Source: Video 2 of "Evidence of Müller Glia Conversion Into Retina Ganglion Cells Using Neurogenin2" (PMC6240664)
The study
The authors grow Müller glia from the retinas of postnatal day 7-9 mice, introduce plasmids for the transcription factor Neurog2 or Ascl1 by nucleofection, and test whether and how this changes the identity of the cells. They also compare glia expanded with or without the growth factors EGF and FGF2.

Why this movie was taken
It is part of the functional test of the nucleofected cultures. These glia were expanded without EGF/FGF2 and then nucleofected with Neurog2-I-DsRed; the culture also contains non-transfected glia. Cells are loaded with the calcium dye Oregon Green BAPTA-1 (shown in grey; brighter when calcium rises). The DsRed signal marking transfected cells does not appear to be shown. Single panel, about two weeks after nucleofection (the paper gives 13 days, 15 days and 2-3 weeks in different places). The caption states 600 frames, 10 ms exposure, no interval; many frames in the file are duplicates. No clock or scale bar.

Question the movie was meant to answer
Does intracellular calcium change over time in individual cells of this culture, in which cells, and with what time course?

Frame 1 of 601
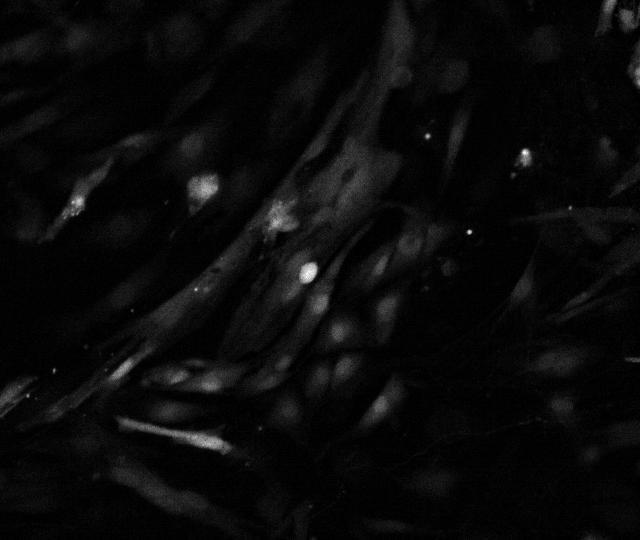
This culture pairs mouse Müller glia, the radial support cells of the retina, with sister glia given Neurog2, a proneural transcription factor that may push them toward a neuronal fate. Oregon Green BAPTA-1 reports cytosolic calcium, which resting cells hold near 100 nM by pumping it out or into the ER. In other preparations, glia typically raise calcium over seconds through IP3-driven ER release, whereas neurons firing action potentials admit it through voltage-gated channels, giving an abrupt rise and slower decay. The movie asks which of these, if either, individual cells show.

Most cells here are dim, broad or spindle-shaped and aligned in overlapping bundles, as expected of spread glia, with many brighter over the nucleus, where the cell is thickest and the dye can also enter. A few stand out: a small, compact, very bright body lying on the central glia, a rounded cell up and to its left, and a slender rod-like cell below. A small soma to the right tapers into fine processes, a shape compatible with neuronal conversion, but without DsRed its identity is a guess. Brightness in one frame cannot establish high calcium, since dye loading, cell thickness and failing health also raise it; only changes within a cell over time will.

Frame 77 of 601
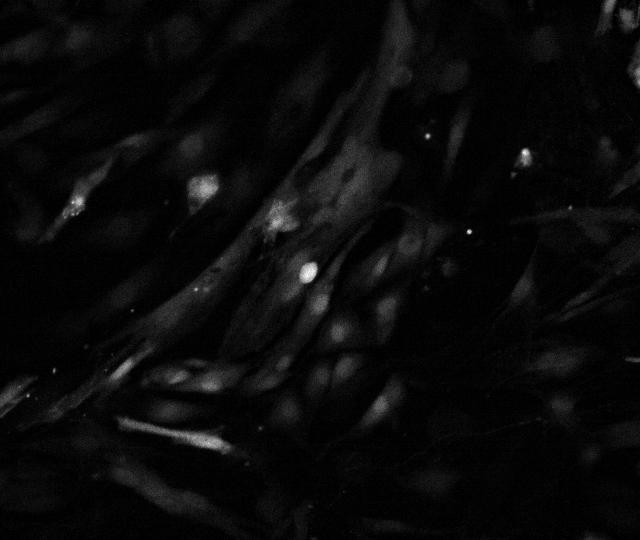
The cells hold calcium at a steady level over this stretch: neither the spread glia nor the small tapering soma to the right brightens and recovers, and no wave passes between neighbours. Flat fluorescence means that entry and leak from the ER are balanced by pumping back out or into stores, at least within what the dye can resolve.

The compact body on the central glia, the rounded cell up and to its left, and the rod-like cell below stay as bright as they began, within about 1%. If the exposures followed each other at 10 ms, as stated, these 77 frames last only about 0.8 s. That is long enough to show an abrupt, spike-driven entry in one of these cells, but too short to test for a glial rise, which develops over seconds, or to tell a slowly decaying transient from heavy dye loading or sustained high calcium. The quiet does not show that the tapering cell is non-neuronal either, since an immature neuron can stay silent between spontaneous events or without stimulation.

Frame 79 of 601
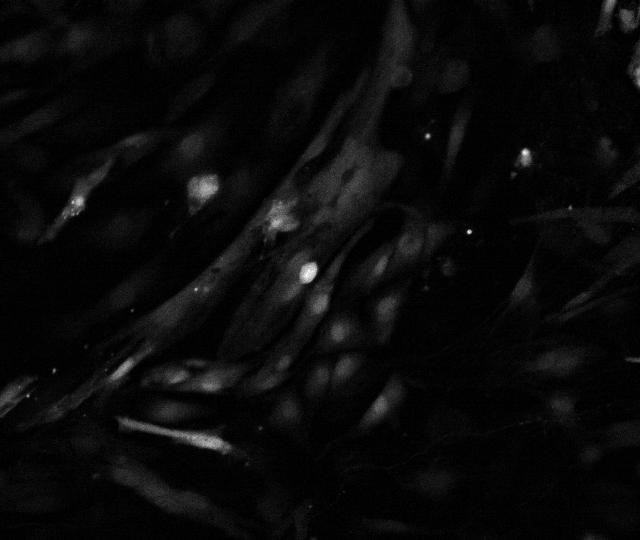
The cells are still quiet: no soma or process in the central bundle, nor the small tapering cell to the right, changes its Oregon Green BAPTA-1 signal by more than the flicker between neighbouring frames. Slight differences among the central glia do not follow any one cell's outline or pass from cell to cell, so they give no evidence of ER release or a spreading glial wave. The compact body, rounded cell and rod-like cell also hold their levels.

This pair adds little, because only about 20 ms separates the frames if exposures ran back to back. The two images carry different noise, so they are separate exposures and not a repeat of one. A spike-driven calcium entry beginning here could have shown as an abrupt step in one cell, and none did; a slow glial rise would be too small to detect over so short a step.

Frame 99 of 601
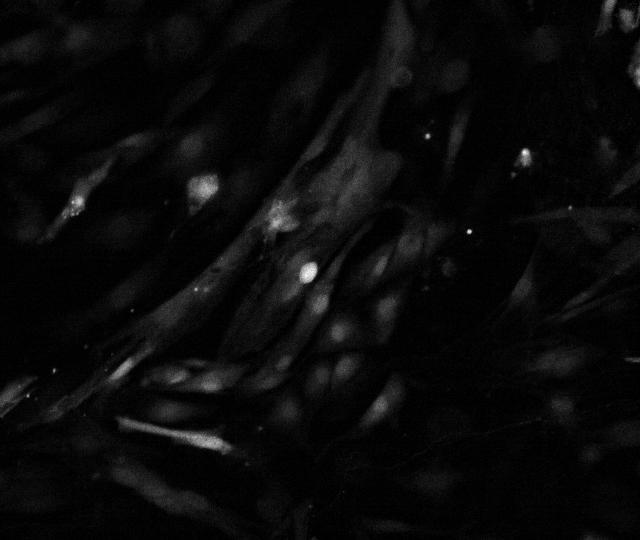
One cell now takes up calcium abruptly. A small, dim, spindle-shaped body lodged in a gap in the broad central glia brightens by nearly 30% between frames 93 and 97, and a smaller swelling in the next gap along the same line brightens by about 20% in the same frames. The faint line joining them also rises, so they are probably the soma and process of one embedded cell. The glia around it change by about 1% at most, and the other cells in view stay level.

An onset this fast, shared by both parts, is what calcium entry through voltage-gated channels during firing would produce. IP3-driven release in glia usually builds more slowly and travels as a wave; in the developing mouse retina, Müller glial transients last about 3-5 s [PMC4566075]. If the exposures ran back to back, the rise here took about 40 ms. The embedded cell is therefore probably neuron-like, perhaps a converted glial cell, but without DsRed a surviving retinal neuron in the culture remains possible.

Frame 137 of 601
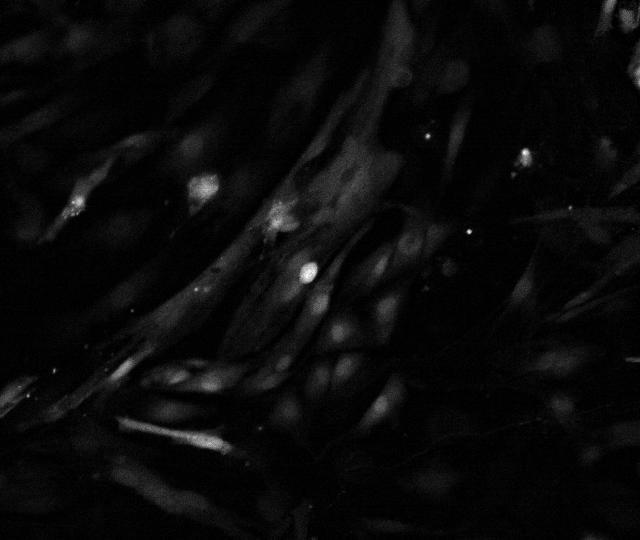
The embedded cell is now clearing its calcium load. Its spindle-shaped body falls from about 29% to 22% above its starting level, and the smaller swelling falls faster, from about 20% to 9%. A thin compartment has more membrane for its volume, so pumps and exchangers can empty it sooner; this is probably why the two differ, and it fits a soma with a process. Averaged over this stretch, a very faint line beyond the swelling is also slightly brighter than before the rise, as a continuing process would be.

The surrounding glia do not follow: neither the spread glia nor the cluster of small cells beside the central bundle brightens, and no wave leaves the active cell. At 10 ms per frame, less than half a second has passed since the rise, so a slow glial reply could still be too early to see.

The compact body on the central glia keeps its brightness and outline. Cells that rupture usually lose cytosolic dye, so its membrane is probably still intact, although this does not separate heavy dye loading from sustained high calcium.

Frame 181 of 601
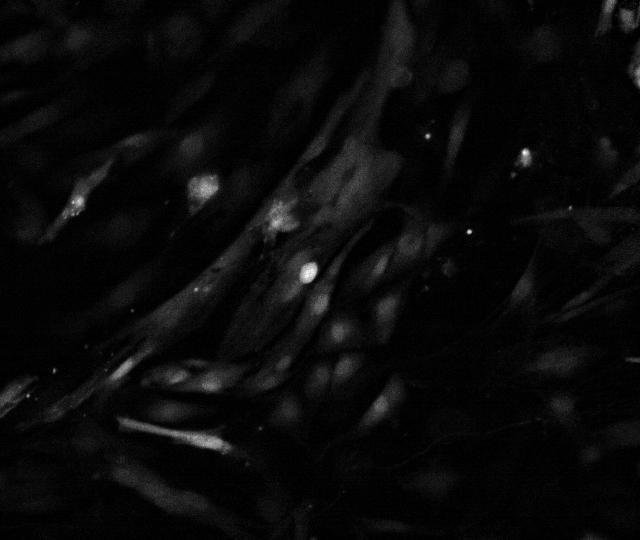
The embedded cell goes on pumping calcium down: its body falls from about 22% to 13% above its starting level, while the smaller swelling is already most of the way back, at about 6%. The fall is smooth, with no second step, so no further large entry occurs here. The spread glia, the cluster beside the central bundle and the tapering cell to the right show neither a rise nor a rise and recovery, and nothing passes between neighbours.

Oregon Green BAPTA-1 is read at a single wavelength without calibration, so the movie shows changes in calcium but not its absolute level. The relative fall in the embedded cell is secure, whereas calling the flat cells low in calcium would be an inference. The caveat matters most for the compact body on the central glia, still as bright as before, where steady signal fits either heavy dye loading or calcium held high.

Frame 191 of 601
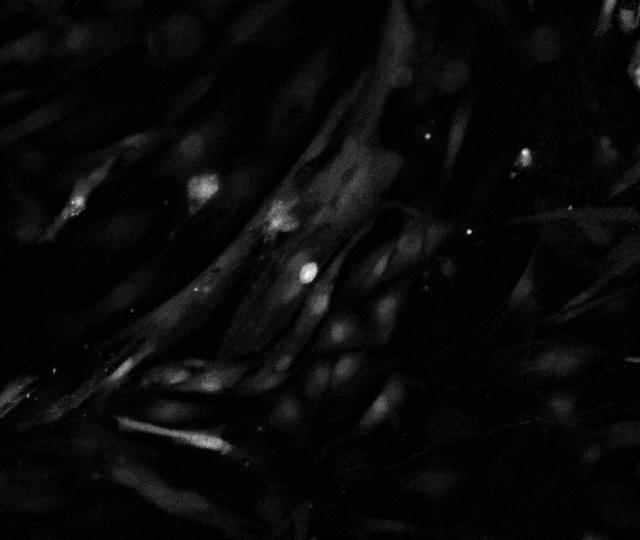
The embedded cell stays part-way through its recovery, its body about 14% above its starting level and its swelling only a few percent above, neither changing by more than the frame-to-frame noise over these ten frames. No other cell shows a calcium event: the spread glia, the cluster beside the central bundle and the tapering cell to the right keep their Oregon Green BAPTA-1 levels, and no signal passes between neighbours.

The compact body on the central glia and the branched patch above it also hold steady, so nothing new separates heavy dye loading from sustained high calcium. This short stretch adds little on the excitability of the flat cells: a cell can keep working voltage-gated channels and stay silent if it does not depolarise far enough to open them.

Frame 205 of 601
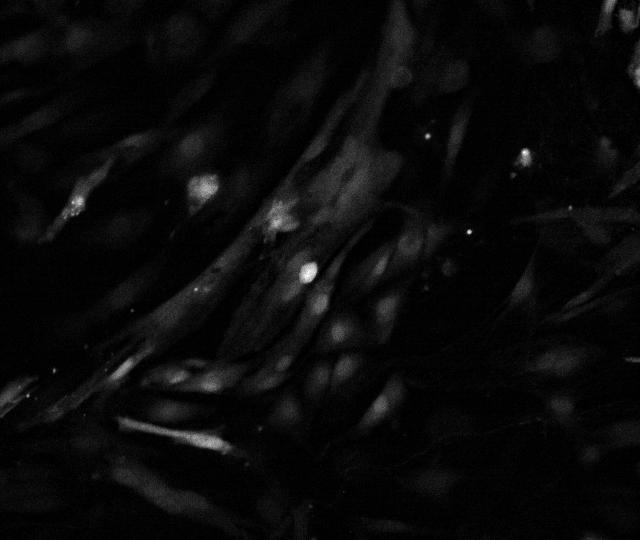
The embedded cell's small swelling is now close to its starting calcium, about 3% above it, while the spindle-shaped body remains about 14% above. The lag fits a larger compartment that takes longer to empty, and the dye itself, by binding calcium, probably slows the return. No other cell brightens and recovers, and no signal passes between neighbours; the compact body and branched patch hold their level and outline.

The thin process running below the cluster stays level within its noise. Such a process holds little dye, so a brief calcium entry confined to it could be missed even while the somata stay flat. The silence of the remaining cells is therefore best established for their cell bodies.

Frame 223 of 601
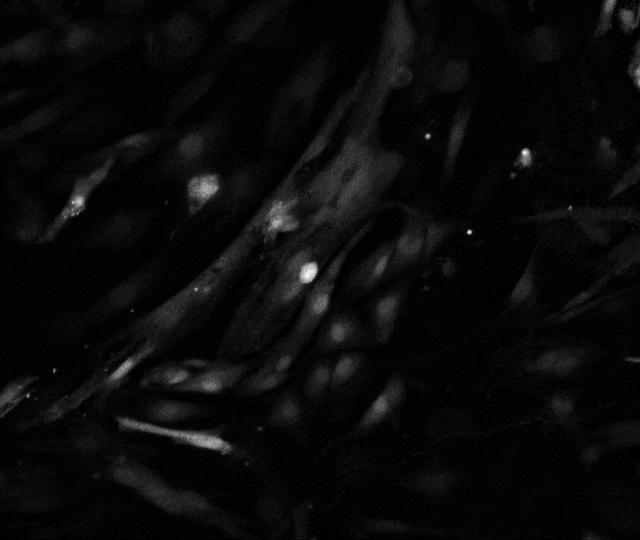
The embedded cell keeps clearing calcium slowly, its body dropping from about 14% to 10% above its starting level while the swelling stays near rest. The spread glia, the cluster beside the central bundle and the tapering cell show no such change, so the recovery belongs to one cell and not to the sheet.

The thin process below the cluster remains level. It can be followed to the edge of a small soma on its right, and a similar beaded fibre leaves the far side of that soma, so it may arise there or simply pass by. Its length, thinness and beading are compatible with a neurite, but glia in culture also extend fine processes.

Most cells have lost only about 1% of their signal since the start, so bleaching is small. The rounded cell has slipped by about 2%, smoothly and without a step, which is as likely to be dye loss as a slow fall in calcium.

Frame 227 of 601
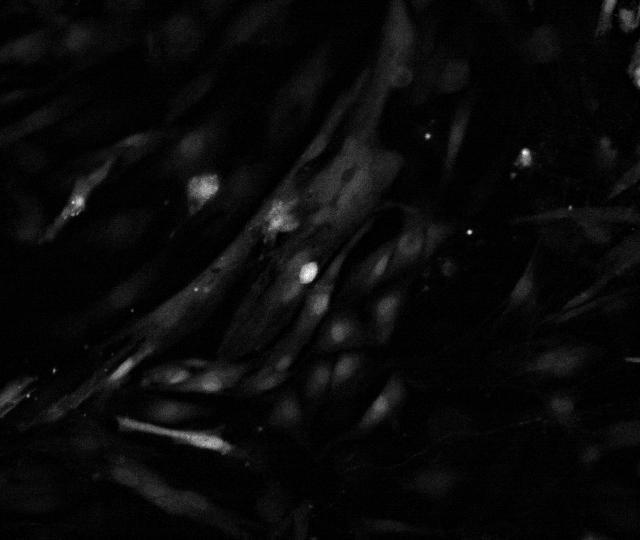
The embedded cell holds part-way through its recovery over these few frames, about 10% above its starting level in the body and a few percent in the swelling, and no other cell changes. The fine processes of the tapering cell and the thin process below the cluster stay within noise, so neither shows calcium entry or clearance.

Several members of the cluster show a bright oval inside a dimmer surround, probably the nuclear region of a flatter cell, so my phrase "small cells" may understate their size. Much of their signal may thus be nuclear. In hippocampal neurons, calcium released in the cytosol entered the nucleus with no measurable delay [PMC1950097], so a large rise in these cells should still have shown there; whether a brief entry near the membrane would reach the nucleus undiminished in these cells is unknown.

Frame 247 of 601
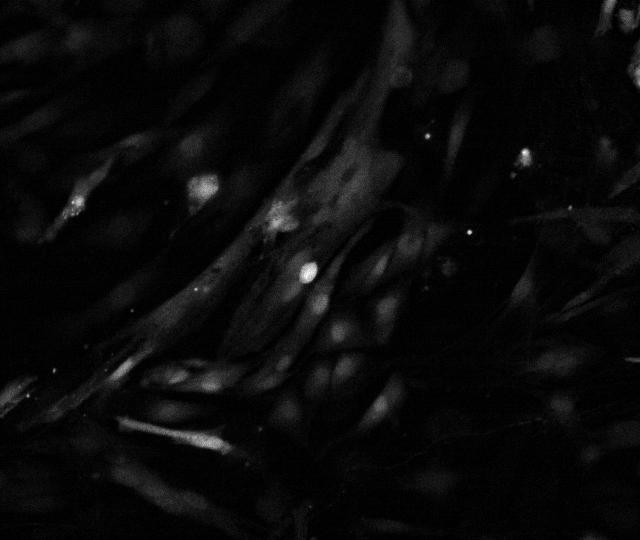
The embedded cell's body stays about 10-12% above its starting calcium while its swelling is back near rest, and the remaining cells stay level: the spread glia, the paired bright ovals in the bundle above the rod-like cell, the cluster and the tapering soma all hold their Oregon Green BAPTA-1 levels.

The glia touching the embedded cell have not answered its event, which began about 150 frames ago. In other retinal preparations, Müller glia pass calcium waves by releasing ATP and, in part, through gap junctions, and in the developing mouse retina neuronal activity drives glial transients by transmitter spillover [PMC4566075]. The lack of a reply here could mean that the active cell released too little transmitter, that these cultured glia lack the receptors, or that about 1.5 s, if frames ran back to back, is too short to wait. This stretch cannot separate these.

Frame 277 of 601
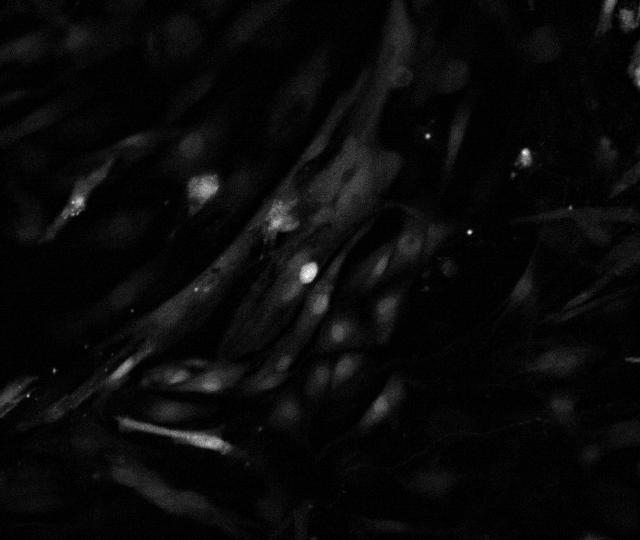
A small slender cell lying just above the paired bright ovals begins to lose signal, falling about 4% since frame 247 after having been level. It keeps its place and outline while the ovals beside it change little, so its calcium is probably starting to fall slowly, although dye leak from this one cell would look alike. The embedded cell meanwhile approaches rest, its body about 7% above its starting level. The spread glia, the cluster and the tapering soma stay flat.

The compact body also stays level, and so does the dimmer oval beside it, probably the nuclear region of the glial cell underneath. In other preparations, damaged cells leak ATP, which raises calcium in nearby Müller glia through P2Y receptors and IP3. The lack of a local response gives no sign of such leakage here, but it is weak evidence, since the glia may have lost responsiveness in culture.

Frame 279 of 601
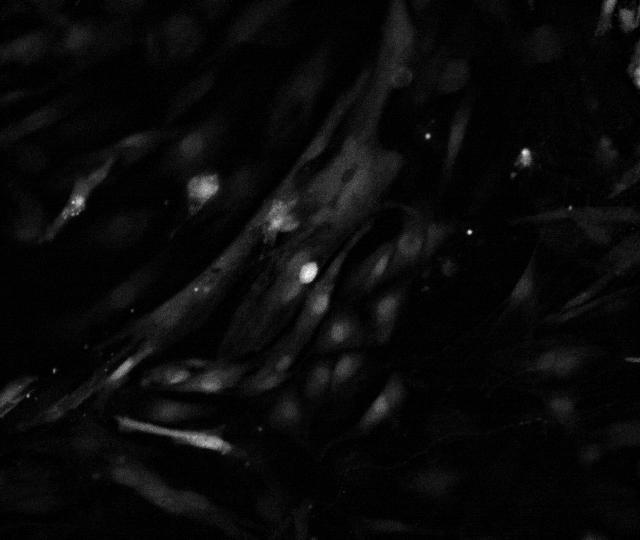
The cells show no resolvable calcium change across these two nearly adjacent frames: the long spread glial cell, the branched patch on it, the paired bright ovals above the rod-like cell and the cluster beside the central bundle all keep their Oregon Green BAPTA-1 levels. The embedded cell's slow recovery and the small slender cell's slow fall are too gradual to register over such a step.

The step is too short to test for a slow glial rise. It excludes only an abrupt, large entry beginning here in one of the visible somata, such as a burst of spikes might produce.

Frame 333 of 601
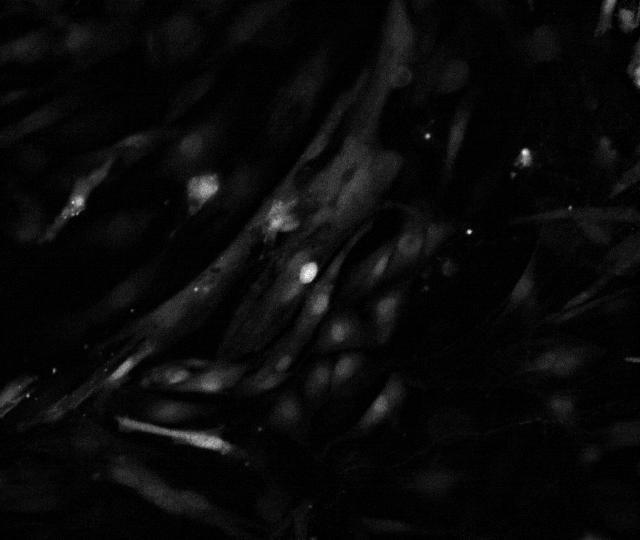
The small slender cell above the paired ovals keeps losing signal, now about 11% below its starting level against about 5% at the last frame. The fall is smooth and spread over tens of frames, quite unlike the abrupt entry seen in the embedded cell. A slow decline in one cell fits a glial-type calcium change, in which pumps outpace ER release and entry after a period of raised calcium, but its earlier rise was not recorded, so loss of dye or a slight change in height remain possible.

The embedded cell is nearly at rest, its body about 5% above its starting level and its swelling back to baseline. The long spread glia, the branched patch, the cluster beside the central bundle and the tapering soma hold their levels, and nothing passes between neighbours. If the tapering cell is a converted neuron, its silence could mean that it lacks enough input or pacemaking current to reach threshold, or has too few voltage-gated channels.

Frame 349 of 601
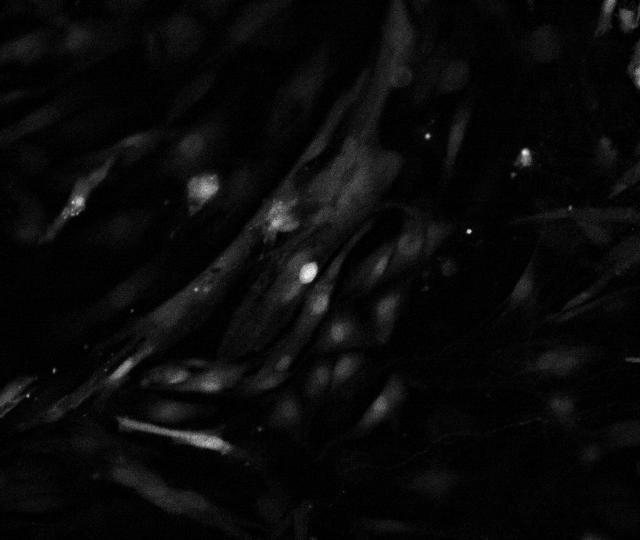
The embedded cell fires calcium in again. Between frames 343 and 347 its spindle-shaped body jumps to nearly 30% above its starting level and its swelling to about 19%, in the same frames and to nearly the same peaks as in the first event. The repeat, in the same two compartments and joined by the same faint line, argues against a chance flicker. It suggests that each event brought in a similar calcium load, probably a similar spike or short burst. The two onsets are about 250 frames apart, or 2.5 s if exposures ran back to back.

The glia around the embedded cell again stay level, as do the branched patch, the cluster and the tapering soma, so the event is confined to one cell. The small slender cell above the paired ovals continues its slow fall, to about 13% below its starting level, with no break at the moment of the second event, so the two changes are probably unrelated.

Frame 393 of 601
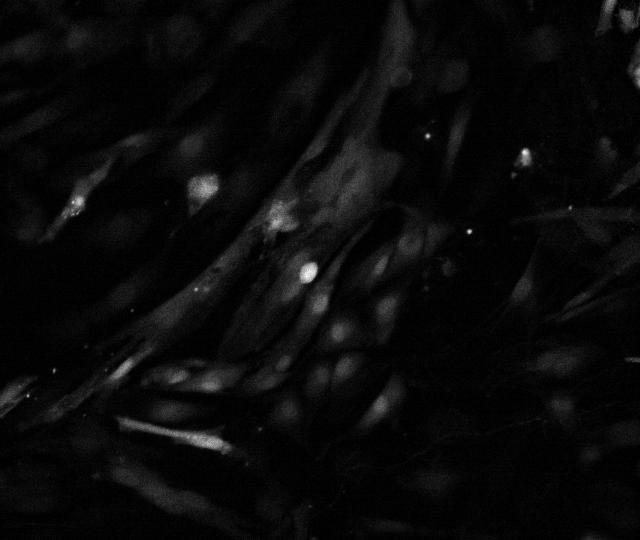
The embedded cell clears its second calcium load as it did the first: its body falls from about 29% to 22% above its starting level and its swelling from about 19% to 11%, the thinner part again recovering faster. The glia touching it stay level. The small slender cell above the paired ovals is down to about 17% below its starting level and still falling slowly.

The cell I have called rounded seems to narrow at its lower end into a dimmer stub and a very faint thread, so "rounded" may undersell its shape. A compact soma with a fine process could be a glial cell turning neuronal, but also a glial cell that has retracted and left a thin tether to the dish, and without DsRed the two cannot be told apart. Its soma is bright enough that a large calcium entry should show, unless the dye is near saturation. It shows no step, only a smooth loss that has reached about 4% since the start, more probably dye loss than signalling.

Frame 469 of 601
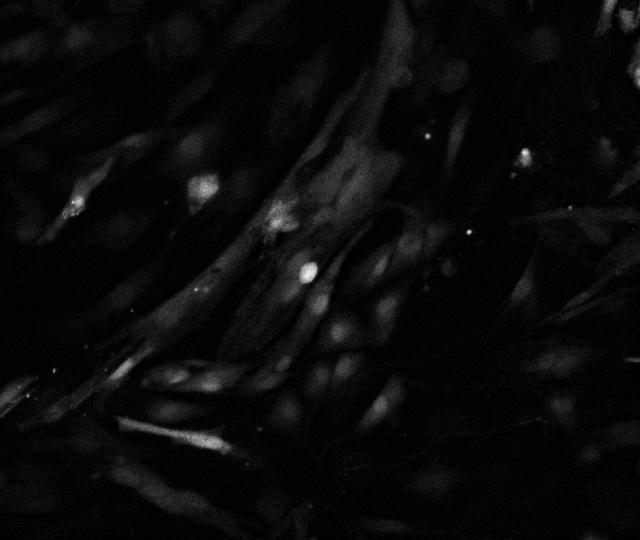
The embedded cell continues to recover, its body falling from about 22% to 14% above its starting level and its swelling from about 11% to 4%, with no third event. The small slender cell above the paired ovals drops further, to about 24% below its starting level. The long spread glia, the branched patch, the compact body, the cluster and the tapering soma hold their levels, and nothing passes between neighbours.

In the developing mouse retina, many Müller glial calcium transients are driven by transmitter released from active neurons [PMC4566075]. Here one neuron-like cell has been active twice, yet the glia touching it show no rise in the 125 frames since the second event, about 1.3 s at 10 ms per frame. A single cell may release too little to recruit them, or may have no mature release sites, or the reply may need longer; which applies is a guess.

The cells also keep their outlines and positions, with no retraction or blebbing, as expected over so short a recording.

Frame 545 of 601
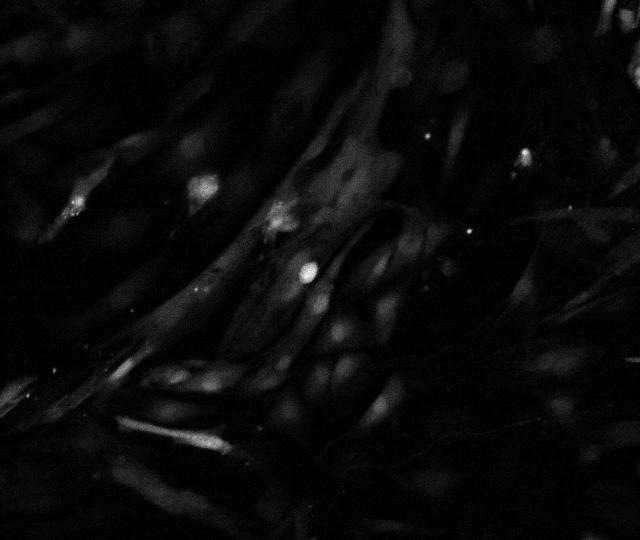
The embedded cell nears rest again, its body falling from about 14% to 8% above its starting level while its swelling reaches baseline. The small slender cell above the paired ovals is still dimming, to about 27% below its starting level, but more slowly than before, as if approaching a new steady state. The long spread glia, the branched patch, the compact body, the cluster and the tapering soma stay level, and no rise passes between neighbours.

The dye's chemistry affects how these changes are read. Oregon Green BAPTA-1 binds calcium tightly, with a dissociation constant near 170 nM in vitro, so a modest rise from a typical resting level should brighten a well-loaded cell. Silence in the moderately bright somata therefore argues against large ER release during this recording. The same tight binding makes the dye a calcium buffer, which can blunt and prolong transients; the embedded cell's true calcium decay may thus be faster than its signal. It also leaves little room for further brightening if the compact body is near saturation.

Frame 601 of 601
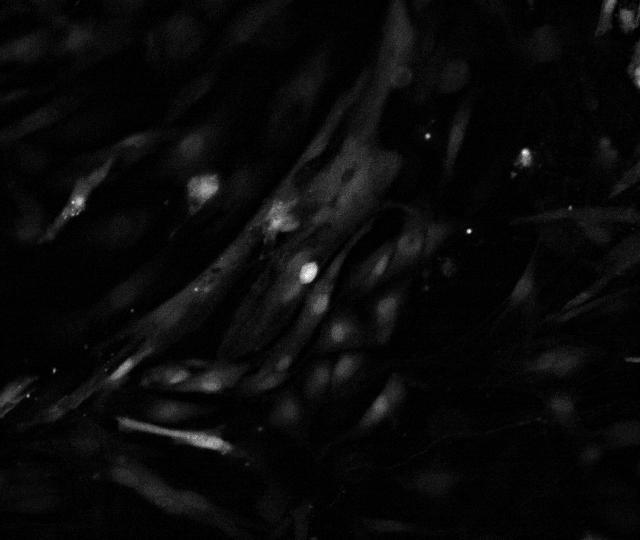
The embedded cell ends the recording almost back at its starting calcium, its body about 4% above it and its swelling at baseline, having completed two events of the same form: an abrupt rise within a few frames and a decay over roughly 50-150 frames, faster in the swelling than in the body. The small slender cell above the paired ovals ends about 30% below where it began, after one slow, smooth fall. The long spread glia, the compact body, the cluster and the tapering soma finish within a few percent of their starting levels, and the rounded cell has slipped about 6% without a step.

The movie thus shows two time courses in two cells. The fast one is neuron-like, and in the companion recording of Neurog2-treated glia grown with EGF/FGF2 the induced neuron also rises within a few frames. The slow one is compatible with a glial change. Without DsRed, neither cell can be assigned to the transfected population, and the silence of the others decides nothing: 600 exposures of 10 ms, back to back, last only about 6 s.

